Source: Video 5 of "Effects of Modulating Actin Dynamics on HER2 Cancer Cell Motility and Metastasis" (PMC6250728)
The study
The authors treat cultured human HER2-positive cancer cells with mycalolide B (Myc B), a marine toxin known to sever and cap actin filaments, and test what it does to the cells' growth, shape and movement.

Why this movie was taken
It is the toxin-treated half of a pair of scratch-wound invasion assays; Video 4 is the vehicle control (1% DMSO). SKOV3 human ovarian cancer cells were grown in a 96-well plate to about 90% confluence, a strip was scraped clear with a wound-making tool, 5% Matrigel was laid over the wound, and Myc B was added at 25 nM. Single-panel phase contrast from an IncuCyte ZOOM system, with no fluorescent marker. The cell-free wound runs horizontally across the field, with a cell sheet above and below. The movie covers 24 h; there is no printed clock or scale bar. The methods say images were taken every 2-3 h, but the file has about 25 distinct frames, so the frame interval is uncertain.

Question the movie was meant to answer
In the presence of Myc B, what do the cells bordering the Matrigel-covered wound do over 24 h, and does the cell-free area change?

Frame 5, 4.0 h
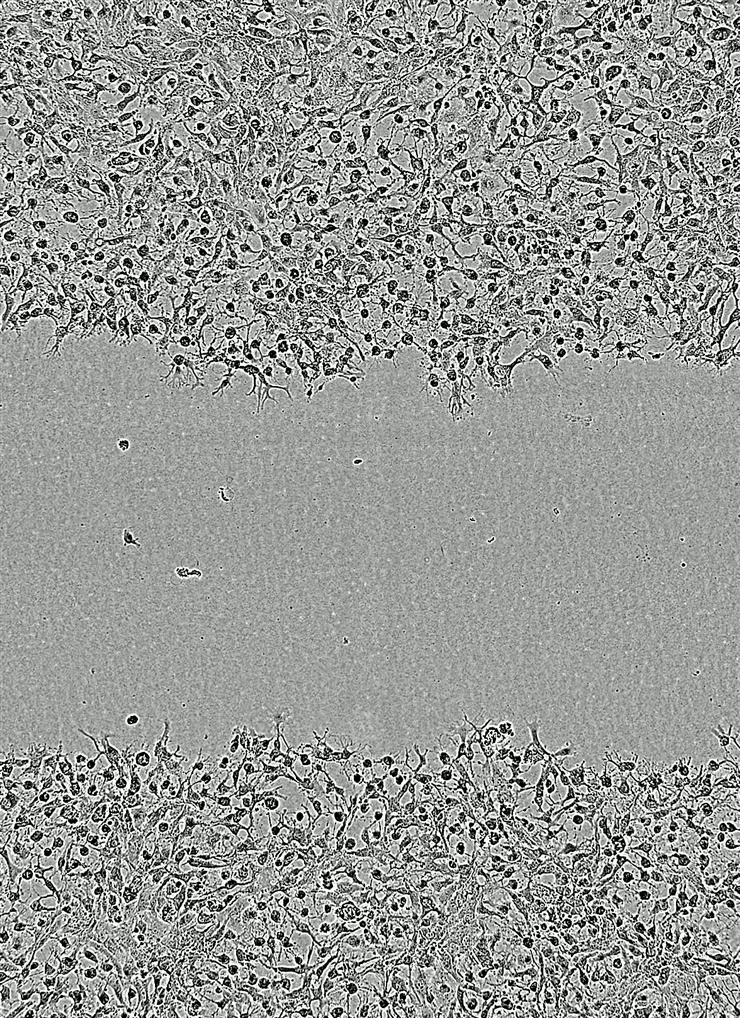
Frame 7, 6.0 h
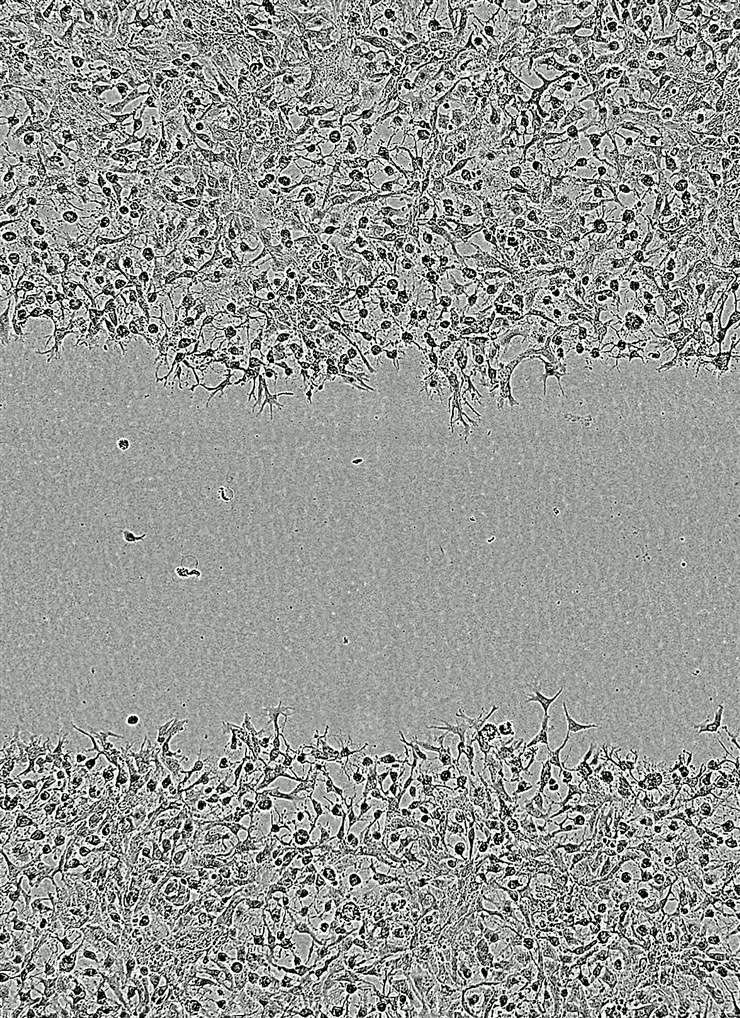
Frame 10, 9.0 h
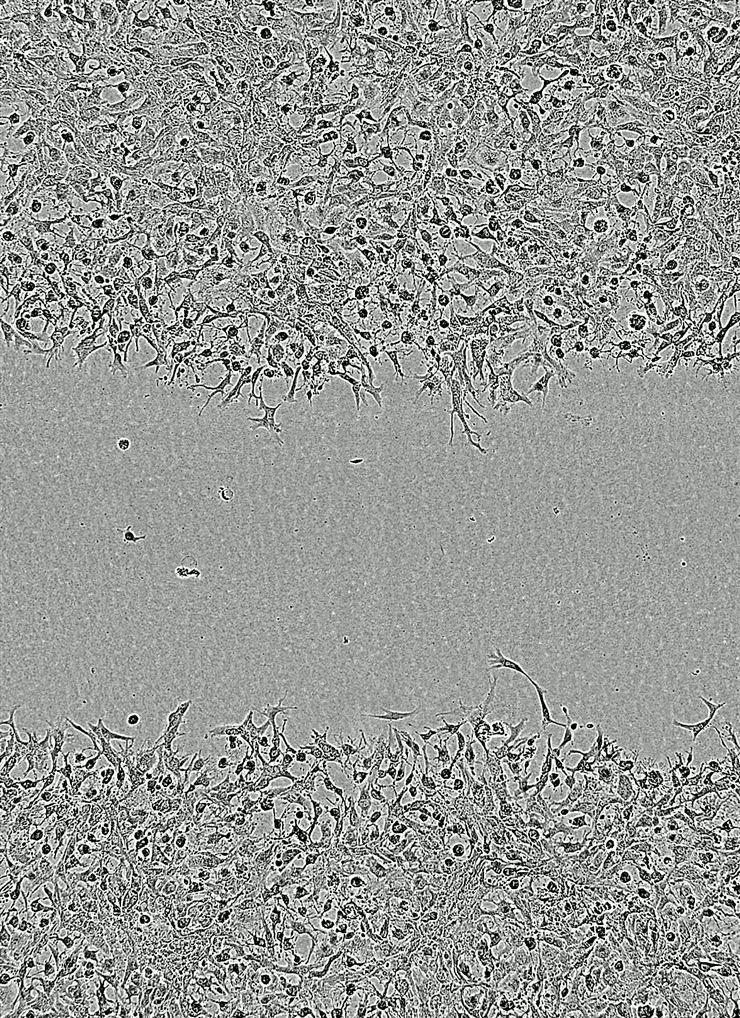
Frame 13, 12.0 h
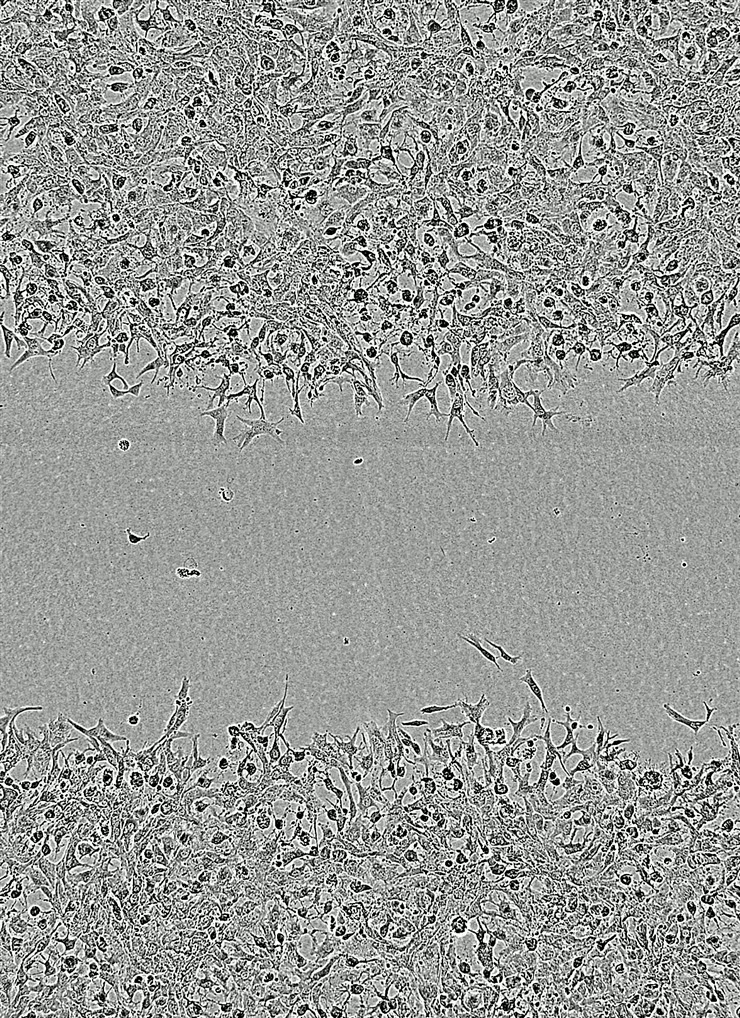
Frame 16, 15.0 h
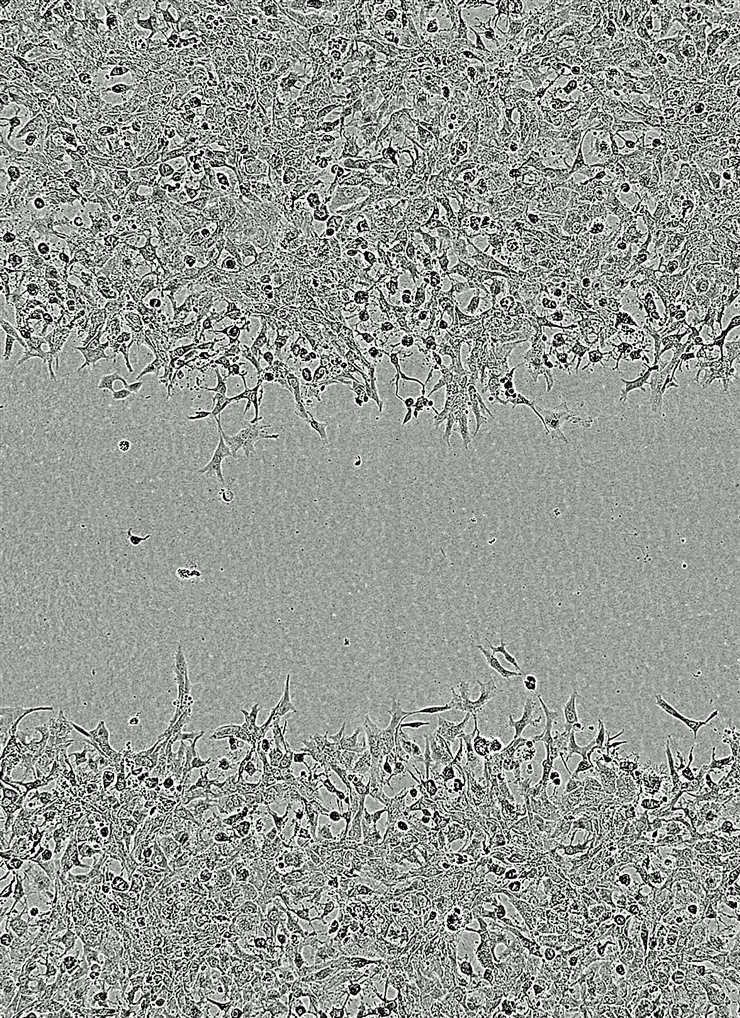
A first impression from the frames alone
Recovery is patchy, with flat recovered cells next to a persistent arborised patch in the same well. From about 9 h one region behind the upper margin fills with flat, granular, aligned cells. The region beside it keeps separate dense round cells with thin arms and bare spaces, and some remain at 24 h. A uniform fall in free toxin would predict a more uniform recovery. Inference: toxin load per cell, local density, cell contacts, cell-cycle stage or clonal differences could set recovery, and flat neighbours may help each other respread.

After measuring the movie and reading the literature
Rounded cells linger in one small patch
In one well given an actin-breaking toxin, the dark, balled-up ovarian cancer cells become about four to five times fewer by the end while flat cells fill the sheet, and one small patch by the upper wound edge keeps about twice as many balled-up cells as chance predicts, but patchiness across the well is not established.

Three tests decide this finding, and none gives it full support. Are stragglers clustered beyond chance? In one place, modestly. Does it repeat? No other movie can show it, and the second sheet in this well does not do so consistently. Are the stragglers alive? That needs a death marker, which this well lacks.

What is seen is plain. At 25 nM mycalolide B, SKOV3 cells collapse into dark bodies with thin arms within about three frames. Counted bodies go from 170 to 861, then fall to 190 as the sheets become flat and granular; the DMSO well has no surge. I checked what becomes of single bodies by viewing 24 of 222 track ends: about 12 flattened, 7 were still round because the tracker had lost them, 2 fragmented and 3 were unclear. So re-spreading is common but its frequency is not measured. One cell in the authors' Video 1, at the same dose, also shrinks and re-spreads.

The first reader's patch is there. Round cells hold their places from about frame 5 to 25 beside a flat region. Counting without tracks, the patch holds about twice the round cells expected at frame 25 (5 against 2.3, 12 against 5.2, 7 against 3.0 with three detectors). A track-based scan finds the same place (p=0.006; adjusted 0.036, 0.010, 0.25). But in tracking-free scans the strongest spot moves between frames and detectors, and at frame 25 gives p=0.14, 0.05 and 0.52. In the lower sheet one detector gives hot spots, at shifting places, and two give none. Clustering over the whole well is weak above and near zero below.

The explanations offered, toxin load, contacts, cycle stage, clones or helpful neighbours, are untested. Starting gaps go weakly with longer rounding (rho 0.16-0.25), yet a tile test disagrees in the lower sheet, and detection is easier on bare ground. Patch cells are nearly as still as debris from frame to frame, but change more over four frames (0.54 against 0.72). I cannot separate slow from dying.

The paper plots endpoint wound density for this assay, and its other figures of the toxin add no recovery or regional data. The nearest paper opened reports density-dependent mycalolide A effects between wells. What remains new is small: one well, one local excess of stragglers, most simply ordinary variation between cells, with chance or a margin effect still possible.

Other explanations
1. Patch cells are dead or dying rather than slow (about 0.4 as a component, not exclusive). For: nearly fixed positions; one-frame image correlation 0.70 in the patch, 0.40 random sheet, 0.74 debris; fragmentation seen in 2 of 24 sampled elsewhere. Against: four-frame correlation 0.54 vs debris 0.72; arms kept; PI uptake in source Fig. 2C comes mainly after 24 h, in a low-density assay. Needs PI in this well: cannot be run.
2. Flat neighbours help each other (about 0.1). For: weak residual autocorrelation in upper sheet. Against: none in lower; 1 separate cell in Video 1 re-spreads, though it does not show neighbours have no effect.
3. Uneven toxin or Matrigel, or a margin effect (about 0.15). For: patch is at the margin, and margin cells are tracked round slightly longer (mean last frame 11.5-13.4 vs 9.5-10.8). Against: collapse broadly synchronous by frames 3-5. Toxin was not imaged.
4. Clonal or cell-cycle difference (about 0.1). No marker.
5. Chance, or detection bias, producing one hot spot (about 0.35). For: frame-25 scan p=0.14, 0.05, 0.52; scan maxima shift. Against: the patch is visible by eye.
Rivals overlap, so figures do not sum to one.

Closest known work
PMC6525181 (opened, passages read), nearest: mycalolide A in HeLa and MDA-MB-231; the effect depends on concentration and seeding density, which the authors attribute 'probably' to severing and high-affinity, irreversible action. Same: toxin family, toxin-per-cell logic, only a fraction of cells affected at low dose. Differs: between wells, binucleation at 20 h, no within-well map or recovery timing. Left as new: only a description, in one well, of loss of rounded cells over time and one local excess of stragglers.
PMC6250728 (source, opened): same assay, endpoint only.
Abstracts only, not opened: PMC6303304 (cell-to-cell variation in drug-response timing), PMC4847871 (cytochalasin B, protrusion-bearing cells), PMC13110761 (mycalolide C targets tubulin).

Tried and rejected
First detector (sigma 3, threshold 85) missed most visible round cells; dropped, retained detector checked on overlay. A check returned no output, unused. Using track end as time of recovery: weakened by 7 of 24 false ends, so a tracking-free scan was added; it supports a local excess but not a stable single hot spot. Local density as driver: per-cell rho -0.08 to 0.12, two of six significant at small positive values; the negative density-fraction tile correlations share a denominator. Tile-level gap test conflicts between sheets. Drift and splicing excluded. My earlier statement that most cells recover is narrowed: the fall in round bodies is counted, individual recovery only sampled. Frame interval not verifiable (Methods 2-3 h; 25 distinct frames), so frame numbers are used.

